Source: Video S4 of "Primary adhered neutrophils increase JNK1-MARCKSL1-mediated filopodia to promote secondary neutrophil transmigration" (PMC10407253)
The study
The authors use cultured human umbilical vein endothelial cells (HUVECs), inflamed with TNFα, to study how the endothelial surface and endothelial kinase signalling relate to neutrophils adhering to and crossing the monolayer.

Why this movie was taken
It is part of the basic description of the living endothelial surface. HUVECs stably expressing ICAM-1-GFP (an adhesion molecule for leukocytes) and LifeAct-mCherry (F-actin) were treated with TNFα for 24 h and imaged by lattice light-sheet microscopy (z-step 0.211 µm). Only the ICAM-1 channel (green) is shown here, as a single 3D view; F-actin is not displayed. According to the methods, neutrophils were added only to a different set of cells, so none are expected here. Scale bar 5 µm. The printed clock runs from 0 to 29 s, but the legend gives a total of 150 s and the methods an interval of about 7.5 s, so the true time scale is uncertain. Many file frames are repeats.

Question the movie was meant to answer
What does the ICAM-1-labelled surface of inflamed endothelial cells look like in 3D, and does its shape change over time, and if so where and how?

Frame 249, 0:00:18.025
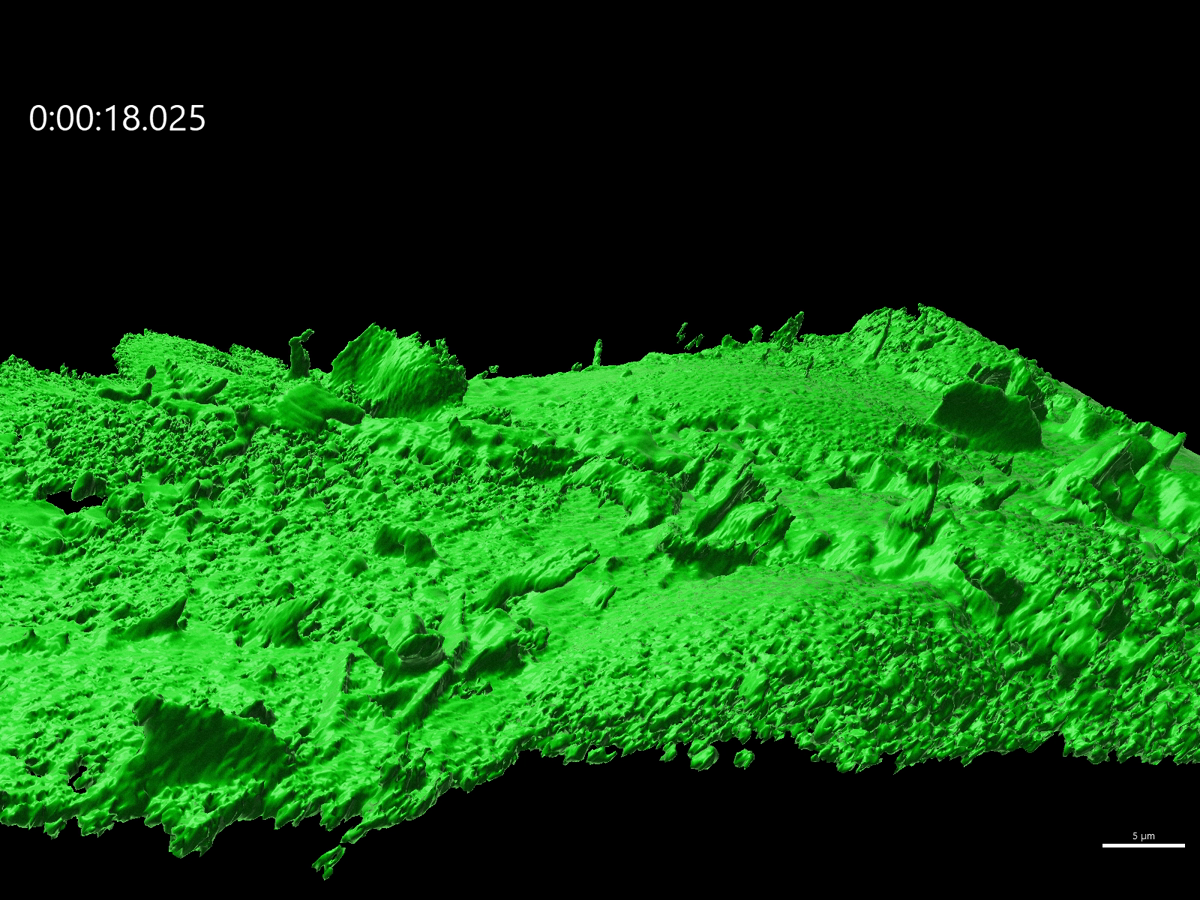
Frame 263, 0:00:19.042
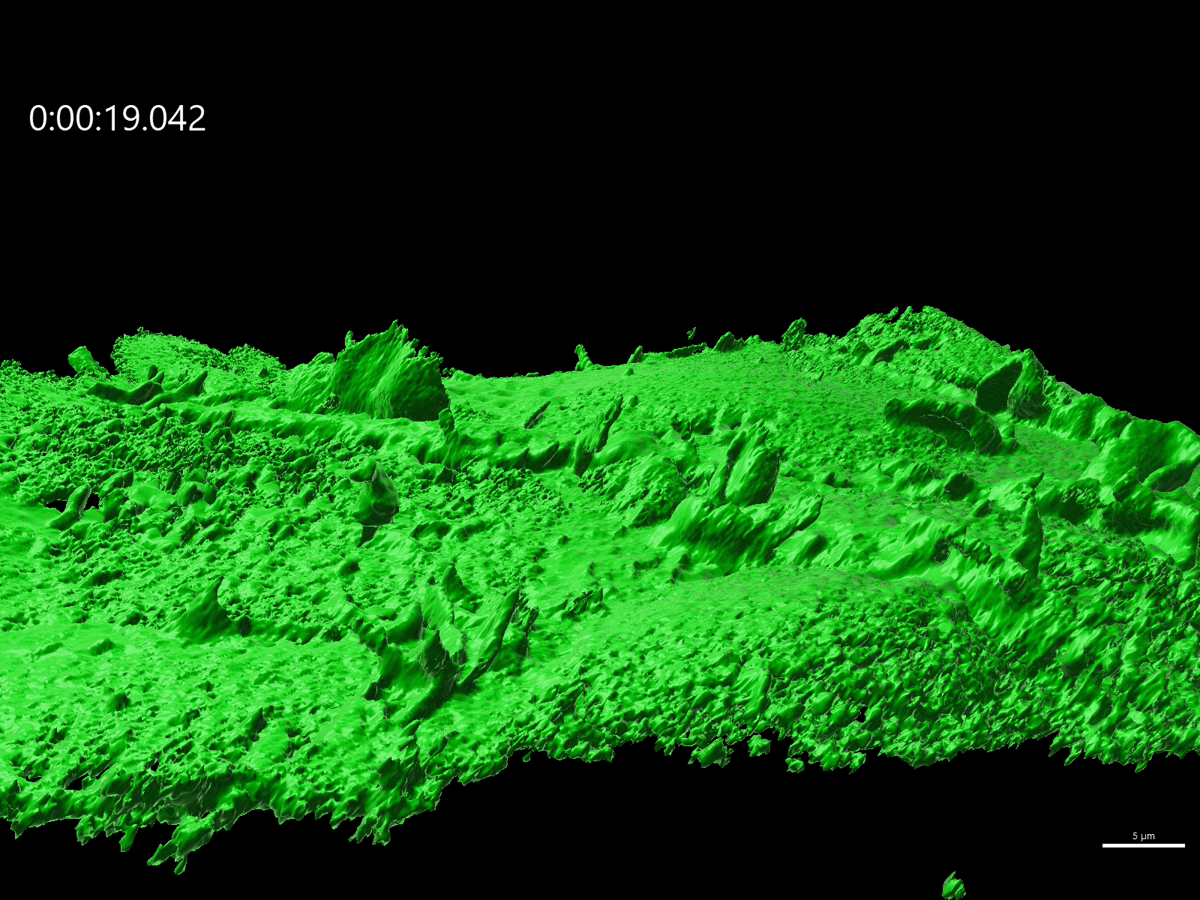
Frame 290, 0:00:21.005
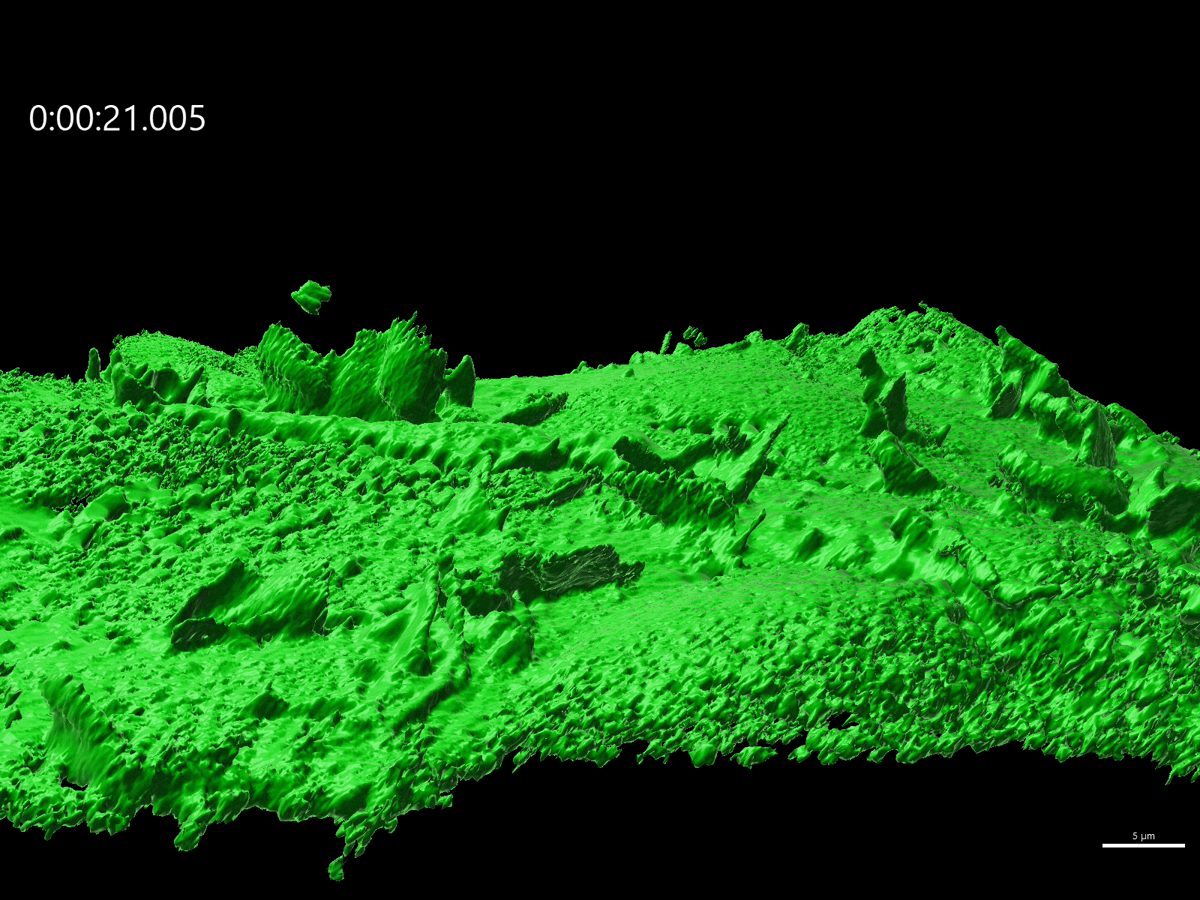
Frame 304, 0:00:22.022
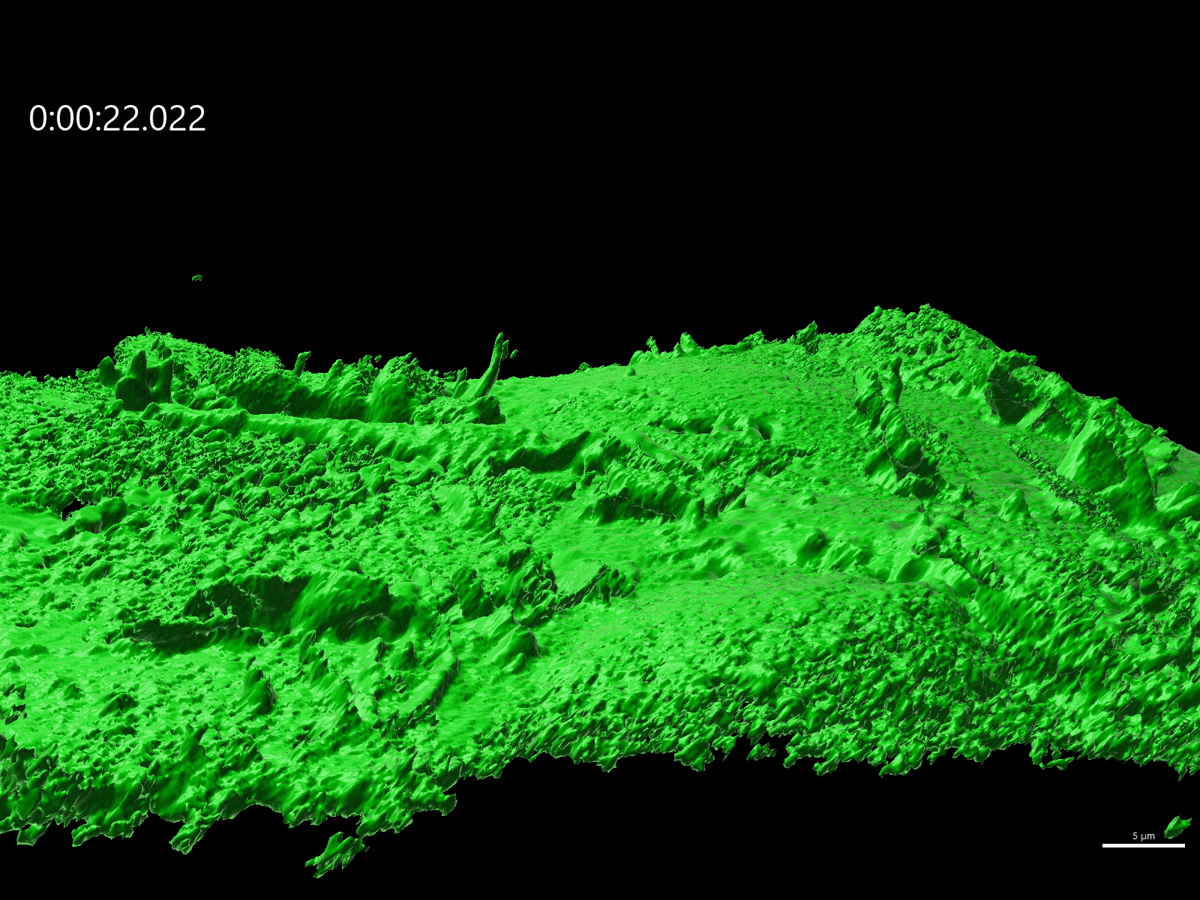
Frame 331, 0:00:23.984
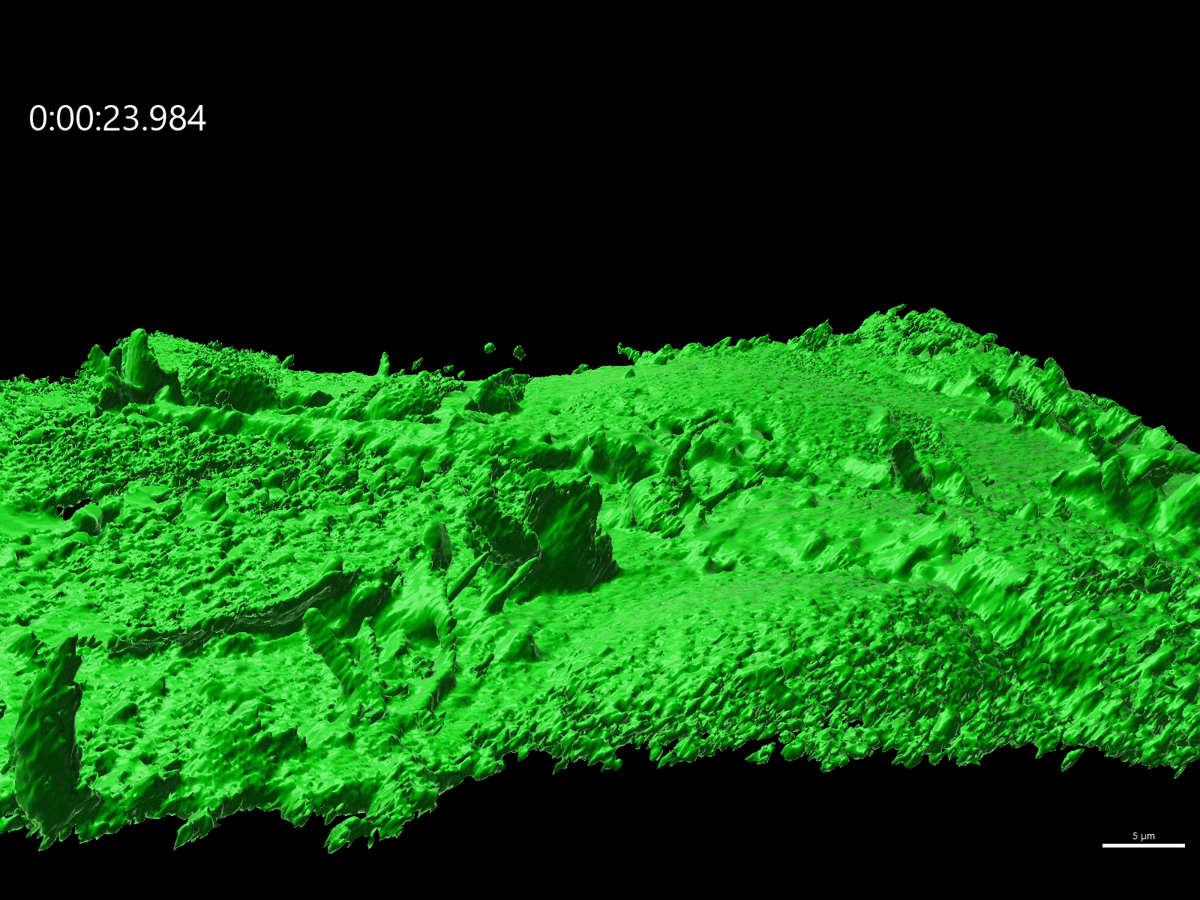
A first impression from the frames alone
One ruffle can be traced from a small seed to a 20 µm wall over many volumes, unlike the one- or two-volume folds around it. Seen: a small pointed fold (frames 249-274) is followed at about the same place by a creased sheet (286-297), a longer hollow-faced fold (304-308), a thin long ridge (320-331), a wall (343-354), a taller pointed wall (359-365) and a curled wall (373-377). It is flattened by frame 388. Inference: this may be a single structure spreading sideways along its base, as a laterally propagating actin wave would, with a temporary loss of height. Nearby folds usually change identity every volume, so there may be two classes of protrusion. Continuity between volumes is not proven.

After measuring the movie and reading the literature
A 20-micrometre membrane wall grows, then collapses
In one recording of an inflamed blood-vessel lining, small actin-filled folds on an existing actin-rich edge are followed within about a minute by one membrane wall roughly 20 micrometres long that soon collapses; it looks like a large ordinary membrane ruffle, and the images do not show whether one fold spread or several fused.

The continuity claim first: it is not established. Following the fold from v17 to v23, template matching beat all unrelated volumes in only 1 of 12 tests, and fold overlap with the next volume ranges from 0.12 to 0.70, often within the chance range (90th percentile about 0.59). No positive control was run for the template test, so this is absence of support, not disproof.

What is solid is the wall itself, in one event. The movie holds 30 distinct volumes. The F-actin and merged videos are the same recording with matching volume changes: a second channel, not a replicate. At v24-27 the outlines agree (IoU 0.53-0.64), and 3 of 3 wall-stage steps overlap above the chance 90th percentile in both channels, before a drop to 0.27 and 0.26. Outlines agree poorly before and after (0.07-0.36), when folds are small or the surface is rough. By eye the wall is about 20-25 um long and 9 um high in projection, perspective uncorrected.

F-actin adds the setting. The base follows an actin-rich edge present from the first volumes, with an actin-poor gap crossed by fibres in front. Folds on it are several: two at v18, two leaves at v21-22. The hand-read crest moves right in 6 of 6 steps to v23, then back at v24. Both spreading and fusion remain open; I favour fusion slightly. At v28-29 dome-like relief remains, so 'flattened' is incomplete; tipping backwards is a reading of shading.

The two-class idea is not supported: other folds also persist above chance, with a single-peaked overlap distribution. One other large ruffle in this recording was seen to rise and collapse. The neutrophil movies, one experiment in two views, showed none in sampled frames, but differ in label and treatment.

The source paper calls these protrusions filopodia and, in what I read, does not trace this event; Fig. 1B shows other stills. Nearest is the same group's PMC8437435, with flap-like, ICAM-1-positive, Rac1/Arp3-dependent protrusions in TNF-treated HUVECs. PMC8042924 and PMC8355319 describe ruffles that lift off, merge, expand laterally and collapse. What is left is a description of one large example. Cause and mechanism are untested here. A 1-2 s movie with a junction marker would separate spreading from fusion.

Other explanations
How the wall forms (exclusive): (a) one fold spreading sideways, as a lateral wave: about 30%. For: crest rightward in 6 of 6 hand-read steps v17-23. Against: link ambiguous at v17-18, two leaves at v21-22, reversal at v24, base also extends left, template 1 of 12. (b) Neighbouring folds recurring on one active edge and fusing: about 50%. For: several folds at once, edge there from the start. Against: single ordered crest at v19-22. (c) Cannot be assigned or other, including loss and regrowth between volumes: about 20%.
What the site is (not exclusive of the above): junctional protrusion (JMP) or JAIL, about 50%. For: edge with fibres across a gap. Against: no VE-cadherin shown; JAIL are described as 1-5 um. Macropinocytic cup, about 15%: curled wall then domes, but no closed vesicle can be seen in a surface rendering.
Artefact (threshold, lighting, splice) for the wall's existence: below 5%; both channels and 3 of 3 wall-stage steps agree. Lighting does limit height and tilt. Neutrophil or debris: below 3%; none added to this set.

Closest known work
Nearest: PMC8437435 (opened), same group: LLSM of TNF-treated HUVECs with apical junctional protrusions, finger- to flap-like, F-actin-rich, ICAM-1-positive, reduced by Arp3 loss or Rac1 inhibition. What is left as new: only the volume-by-volume description of one roughly 20 um wall.
PMC8042924 (opened): Rac1-driven ruffles in RPE1 that lift off from the periphery, merge, fold and collapse; same life cycle, different cells and stimulus.
PMC8355319 (opened): macrophage ruffles 'expanded laterally along the plasma membrane and protruded vertically'; same growth mode, different cells.
PMC7815704 (opened): JAIL, 1-5 um, about 5 min; smaller.
PMC4320108 (opened): HUVEC local lamellipodia kymographs of protrusion and withdrawal.
PMC5481797 (abstract in search only): circular dorsal ruffles as actin fronts.

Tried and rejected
Dark-face kymograph: shows when the wall is large, but rough surface and right-hand folds contaminate it, so no end speeds are taken; the base-end test the first reader asked for is therefore not achieved. Template tracking: 1 of 12 above all nulls; no positive control was run, so the failures do not disprove continuity. Overlap test for two classes: no support; it pools all steep patches and so measures site persistence more than identity. Not possible here: 1-2 s sampling, a junction marker, Rac1 or Arp2/3 reporters, true 3D heights (only a rendered view exists), an untreated control.

